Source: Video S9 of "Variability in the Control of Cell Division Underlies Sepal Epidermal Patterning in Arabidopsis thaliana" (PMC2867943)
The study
The authors image living sepals, the outermost, leaf-like floral organs of Arabidopsis thaliana, and combine this with computational modelling to ask how the range of cell sizes in the outer epidermis arises. Cells can either divide or endoreduplicate, that is, copy their DNA without dividing. In plant cells, nuclear size scales with DNA content.

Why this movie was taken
It shows one young sepal (a primordium) from a pATML1::KRP1 plant, in which the cell cycle inhibitor KRP1 is moderately overexpressed in the epidermis, for comparison with wild type. Epidermal nuclei (pATML1::H2B-mYFP) are gold; cell walls stained with propidium iodide are green. Coloured dots were added by hand: a cell and all its progeny carry the same colour. Single panel, 3D volume renderings of confocal stacks, with neighbouring flowers cropped away. One image every 6 h for 60 h (11 frames). No clock or scale bar is printed in the frames.

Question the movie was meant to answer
When KRP1 is overexpressed in the epidermis, what do individual epidermal cells and their nuclei do over time as the sepal grows?

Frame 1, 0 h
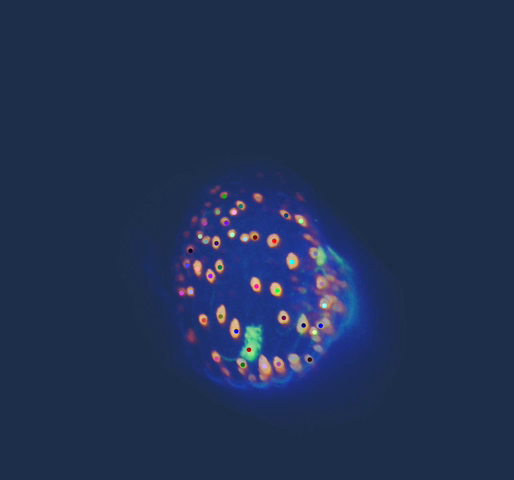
The outer epidermis of this young sepal is a single sheet of cells that must cover an expanding organ, and each cell can either divide or endoreduplicate. In wild-type sepals, cells that stop dividing early and keep copying their DNA become giant cells, while those that go on dividing stay small. Here the ATML1 promoter drives KRP1 in the epidermis. KRP1 binds and inhibits cyclin-CDK complexes, and in other Arabidopsis tissues moderate levels block entry into mitosis while still allowing DNA replication. The experiment therefore asks whether these cells divide or enlarge without dividing. H2B-mYFP marks chromatin, so nuclear size gives an approximate readout of ploidy, and the lineage dots will show a division as two nuclei sharing a colour.

At the start, the nuclei already differ in size. Those over the central face are mostly larger and widely spaced, which implies large cells around them, while many along one flank are smaller and closer together, although curvature and dimmer signal exaggerate that difference. The central cells have probably already endoreduplicated, but one time point cannot prove it. No mitotic figure is evident. Propidium iodide outlines few walls but fills one cell near the lower edge, and probably another on the flank, suggesting damaged membranes and dying cells.

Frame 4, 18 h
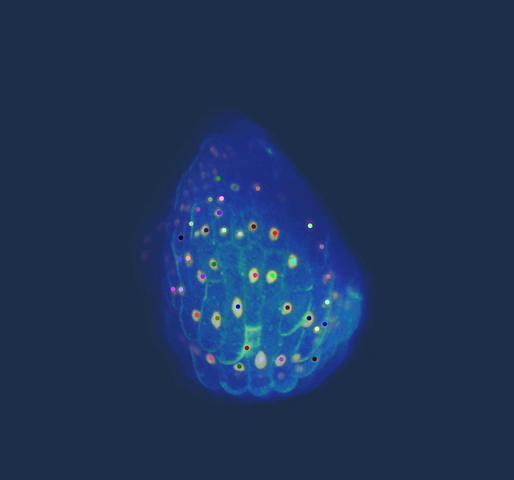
The tracked cells hold back from division while the sepal grows. Over 18 h every lineage that can be followed still has one dot on one nucleus, and no colour has split into two. The nuclei have spread apart modestly, about 6-8% between the basal and upper rows and 12-21% across the middle and upper face, so the cells are expanding without partitioning. The more tapered outline hints at a changed tilt, which could hide some growth in length. This fits a KRP1 block before mitosis.

Propidium iodide now outlines more walls, showing that many central and basal cells are already long and broad, each with a single nucleus, as the earlier spacing implied. Their nuclei look smaller rather than larger as the H2B-mYFP signal dims, so ongoing endoreduplication is possible but not demonstrated. One large central nucleus, which lay basal to its neighbour at 0 h, now lies slightly tipward of it; it has probably moved inside its large cell. Small unmarked nuclei on the flank near the tip could include recent divisions, but they cannot be traced.

The dye-filled basal cell has lost much of its filling and shows no clear nucleus, consistent with cell death. Its neighbours remain intact.

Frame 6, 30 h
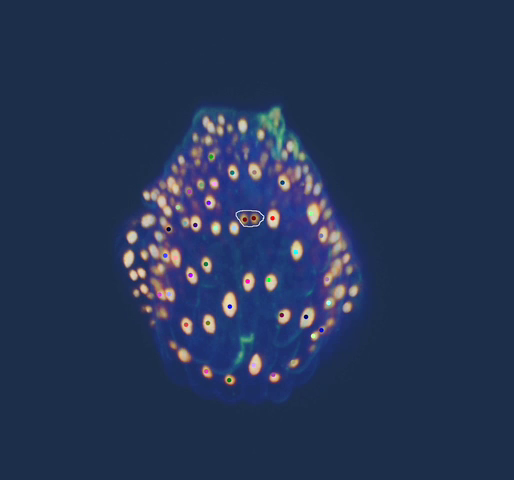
One epidermal cell in the upper central face has divided, so KRP1 restrains mitosis here without abolishing it. Its lineage colour now marks two nuclei side by side, ringed by a hand-drawn line that flags the new division, each smaller and dimmer than the neighbouring nuclei, as expected when replicated chromatin is shared between daughters. Their arrangement implies a new wall along the sepal's length, though none is resolved. At 24 h the mother nucleus was as bright as undivided neighbours of similar size, so its reporter gave no sign of a weaker promoter. The mother probably had enough CDK activity to escape the block.

The other lineages that can be followed remain single while their nuclei move farther apart, somewhat more along the sepal than across it, so growth still comes mostly from cell expansion. The outlines of many central nuclei are about a third larger than at 24 h, consistent with endoreduplication, but the stronger H2B-mYFP signal inflates them. It also reveals crowded small nuclei at the tip and flanks, which need not be new.

The dye-filled basal cell has collapsed to a narrow remnant and lost its dot, supporting cell death. The blunt tip suggests that the earlier taper was partly a visibility effect.

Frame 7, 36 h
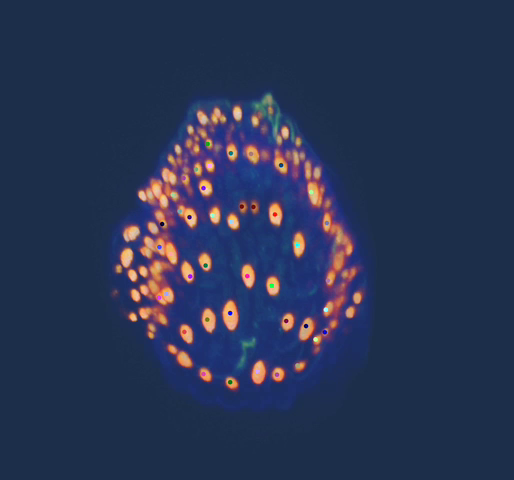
The epidermis keeps growing by cell expansion, and the one division seen so far remains an exception. No further tracked lineage has split. The two sister nuclei from the 30 h division have moved slightly apart, as expected if each now sits in its own expanding daughter cell, although the new wall is still unresolved. They remain small and dim.

Undivided central nuclei look larger, their outlines gaining about a quarter to a half, mainly in length along the sepal axis, most clearly in the big cell above the collapsed basal cell. Continued endoreduplication probably contributes, but nuclei may also be stretching as their cells elongate, and the brighter H2B-mYFP signal limits this comparison.

Nuclear spacing increases by about a tenth both along the sepal and across its upper face, but not across its middle, so expansion is uneven rather than mainly lengthwise. Two central nuclei that lay side by side are now offset; unequal cell growth or nuclear movement inside large, undivided cells could explain this. A doubled-looking, unmarked nucleus on the flank could be a division or overlapping neighbours. The dead cell's remnant persists without visible damage spreading.

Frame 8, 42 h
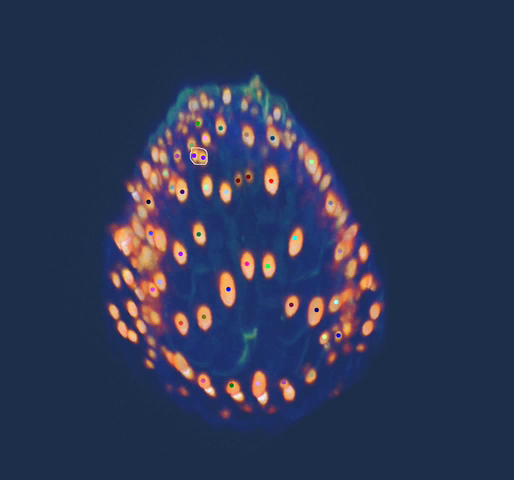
A second lineage, in the upper part of the face, has now divided, so KRP1 makes mitosis rare without excluding it even in an expanding cell. The cell up toward the tip, with one sizeable nucleus as bright as its neighbours at 36 h, now has two smaller, nearly touching nuclei sharing its colour. Their closeness suggests recent mitosis, and their side-by-side arrangement again predicts a lengthwise wall. A hand-drawn line again flags the division. The first sister pair stays small and dim.

The undivided cells keep expanding, and many central nuclei are longer again, with outlines about a quarter to two-fifths larger than at 36 h. This is consistent with continued endoreduplication, but the basal nuclei look doubled with similar offsets, so overlapping image volumes, rather than synchronous division, are likely and could inflate some nuclei too. Two central nuclei that had become offset are level again, while the largest nucleus has shifted well tipward relative to its neighbours; such reversals favour nuclear movement within large cells over unequal growth.

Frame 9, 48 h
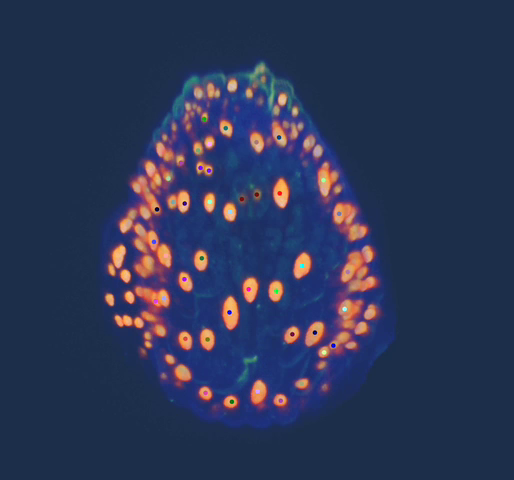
The epidermis returns to growth without division: no tracked lineage has split since 42 h. The second sister pair has resolved into two distinct, compact nuclei, confirming that division. The first pair has moved apart by about two-fifths, against about a seventh for undivided neighbours in the same row, which suggests widening daughter cells. Propidium iodide now faintly traces a rounded outline around this older pair, with part of a line between the nuclei: probably the two daughters and the new lengthwise wall. A rounded pair divided lengthwise could be a young stoma, but no pore is visible. Both pairs remain far smaller than the undivided nuclei, as expected if mitosis halved their DNA content, although the older pair's dim H2B-mYFP signal exaggerates the difference.

Among the undivided cells, nuclei spread lengthwise mainly in the tipward half, while the basal rows look closer together. Faster tipward growth is possible, but a changed tilt of the sepal would look similar. Several central nuclei are shorter and rounder than at 42 h; some keep about the same outlined area and others shrink, so part of their earlier lengthening was shape change or image overlap. No general further enlargement is evident. The basal nuclei are single again, supporting overlap rather than division.

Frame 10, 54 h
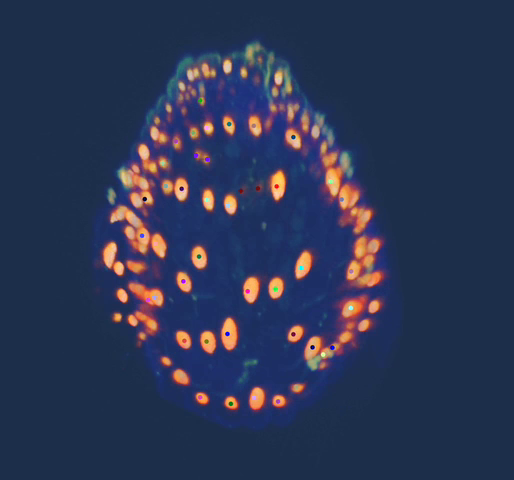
The epidermis again grows without dividing: no tracked colour splits. Nuclear rows separate in the middle and upper-middle of the face, while the rows nearest the base and tip barely move apart. With no basal compression this time, tilt alone explains this less easily, but nuclear movement could also change the spacing, so graded growth remains only possible.

Both sister pairs move slightly farther apart, consistent with expanding daughters. Their H2B-mYFP signal fades, almost to nothing in the older pair, while undivided nuclei stay bright. Halving DNA at mitosis cannot by itself explain this continued loss. Reporter production may have fallen in the daughters, leaving the H2B already made to be lost, or small nuclei may be lying deeper. Both mother nuclei were as bright as comparable neighbours just before they divided, so the fading follows division and gives no evidence that weak promoter activity permitted it.

The long central nucleus shifts basally until it lies nearly beside the row below, without clearly enlarging, supporting movement within a large cell over unequal growth. New propidium iodide-stained patches along the flanks may be damaged cells, but could be debris or image overlap.

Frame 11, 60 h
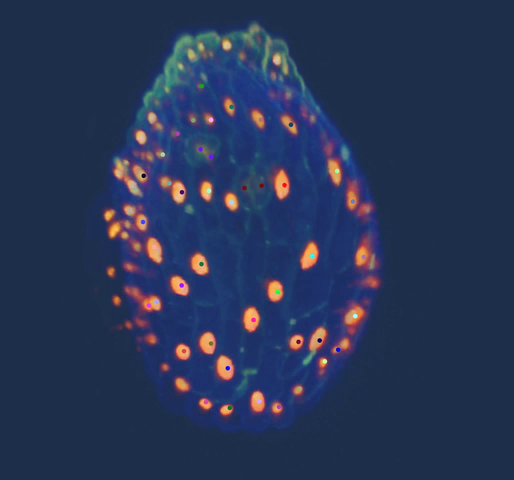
By 60 h the epidermis is still growing without new division: no tracked colour splits, so only two followed lineages have divided visibly. Propidium iodide now reveals long walls between central cells, several running well past a single nucleus, direct support for large, elongated, undivided cells. Two large nuclei have shifted basally, past neighbours that barely moved. The longer one lay far tipward of its neighbour at 42 h and now lies basal to it again, as at 0 h. Such reversible, selective shifts point to nuclear movement inside these cells. Nuclei are not clearly larger than at 54 h, so any further endoreduplication is unresolved here.

Each sister pair sits within a rounded outline. In the older pair a line along the sepal's length separates the two nuclei, so the dividing wall is now visible; the younger pair lies obliquely, with no wall resolved. This suggests young guard cell pairs, each formed by one symmetric division of a guard mother cell. The pairs are still dim. Lower ATML1 promoter activity after division is one possible reason, but ATML1 overexpression induces ectopic guard cells in other tissues (PMC7913478), so stomatal identity need not mean low ATML1. No pore is resolved, so the identity remains tentative. Tipward dimming probably makes nuclei there look smaller.

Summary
Sepal epidermal cells enlarge as the organ grows and may divide or endoreduplicate along the way. Here, pATML1::KRP1 should lower CDK activity, and the sheet grew mainly by cell expansion. At 0 h, nuclei already differed in size. By 18 h they had moved apart modestly, and no tracked lineage had split. One lineage had divided by 30 h and a second by 42 h; each left two small nuclei that faded after division. No other visible tracked lineage split by 60 h. Over 60 h, spacing in the upper face grew by about four-fifths both along and across the sepal, and near the base much less across it. Many undivided central nuclei ended with outlines about two to three times larger in area, consistent with endoreduplication. Most of this rise came between 24 and 42 h, together with a brighter signal, so it overstates nuclear growth. By 60 h, long walls confirmed large, undivided cells in the centre, and each sister pair lay within a rounded outline, suggesting stomata; the older pair's outline was already faint at 48 h. A dye-filled basal cell, probably dead, had collapsed by 30 h while its neighbours remained intact. The sepal's apparent lengthening is partly affected by tilt and by better tip visibility.

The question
Most tracked cells expand without dividing, and many of their nuclei enlarge, consistent with continued DNA replication. The movie answers the division part clearly for cells on the visible face: comparing 0 h with 60 h shows one nucleus for nearly every lineage colour, with exceptions at 30 h and 42 h. In the study's wild-type Video S1, about a dozen divisions are marked in many single 6 h steps, from more visible cells; pATML1::KRP1 Videos S10 and S11 also show a few divisions among cells that mostly stay single. This supports KRP1 making division rare, though sepal age and cell number differ. The endoreduplication part is answered only partly, because DNA content was not measured and H2B-mYFP brightness changes outline size. Some small basal nuclei enlarge less, so the cells do not respond uniformly. Crowded flank and tip cells cannot be judged.

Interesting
1. Both divided lineages end as dim nuclear pairs in rounded outlines, one with a visible dividing wall. They may be guard cells: moderately likely. Their mothers were as bright as comparable neighbours just before division, so the reporter does not support weak promoter activity as the reason they divided. In wild type, small nuclei of repeatedly divided lineages near the tip also look dim while giant nuclei stay bright, so dimness is not specific to these pairs. Test: image a stomatal marker, an ATML1 reporter and an independently driven nuclear marker, then look for pores.

2. Some large nuclei shift past their neighbours and back, as the long central nucleus does: tipward by 42 h, then basally by 60 h. Nuclei probably move within large cells, perhaps along actin. Moderately sure, because walls are mostly unresolved. Test: image every few minutes with a membrane marker, with and without actin disruption.

3. Between 48 and 60 h, nuclear rows separate more in the middle and upper face than at the base. Expansion may be graded along the sepal. Low confidence, since tilt and nuclear movement also change spacing. Test: track wall junctions on the curved surface in KRP1 and wild-type sepals.

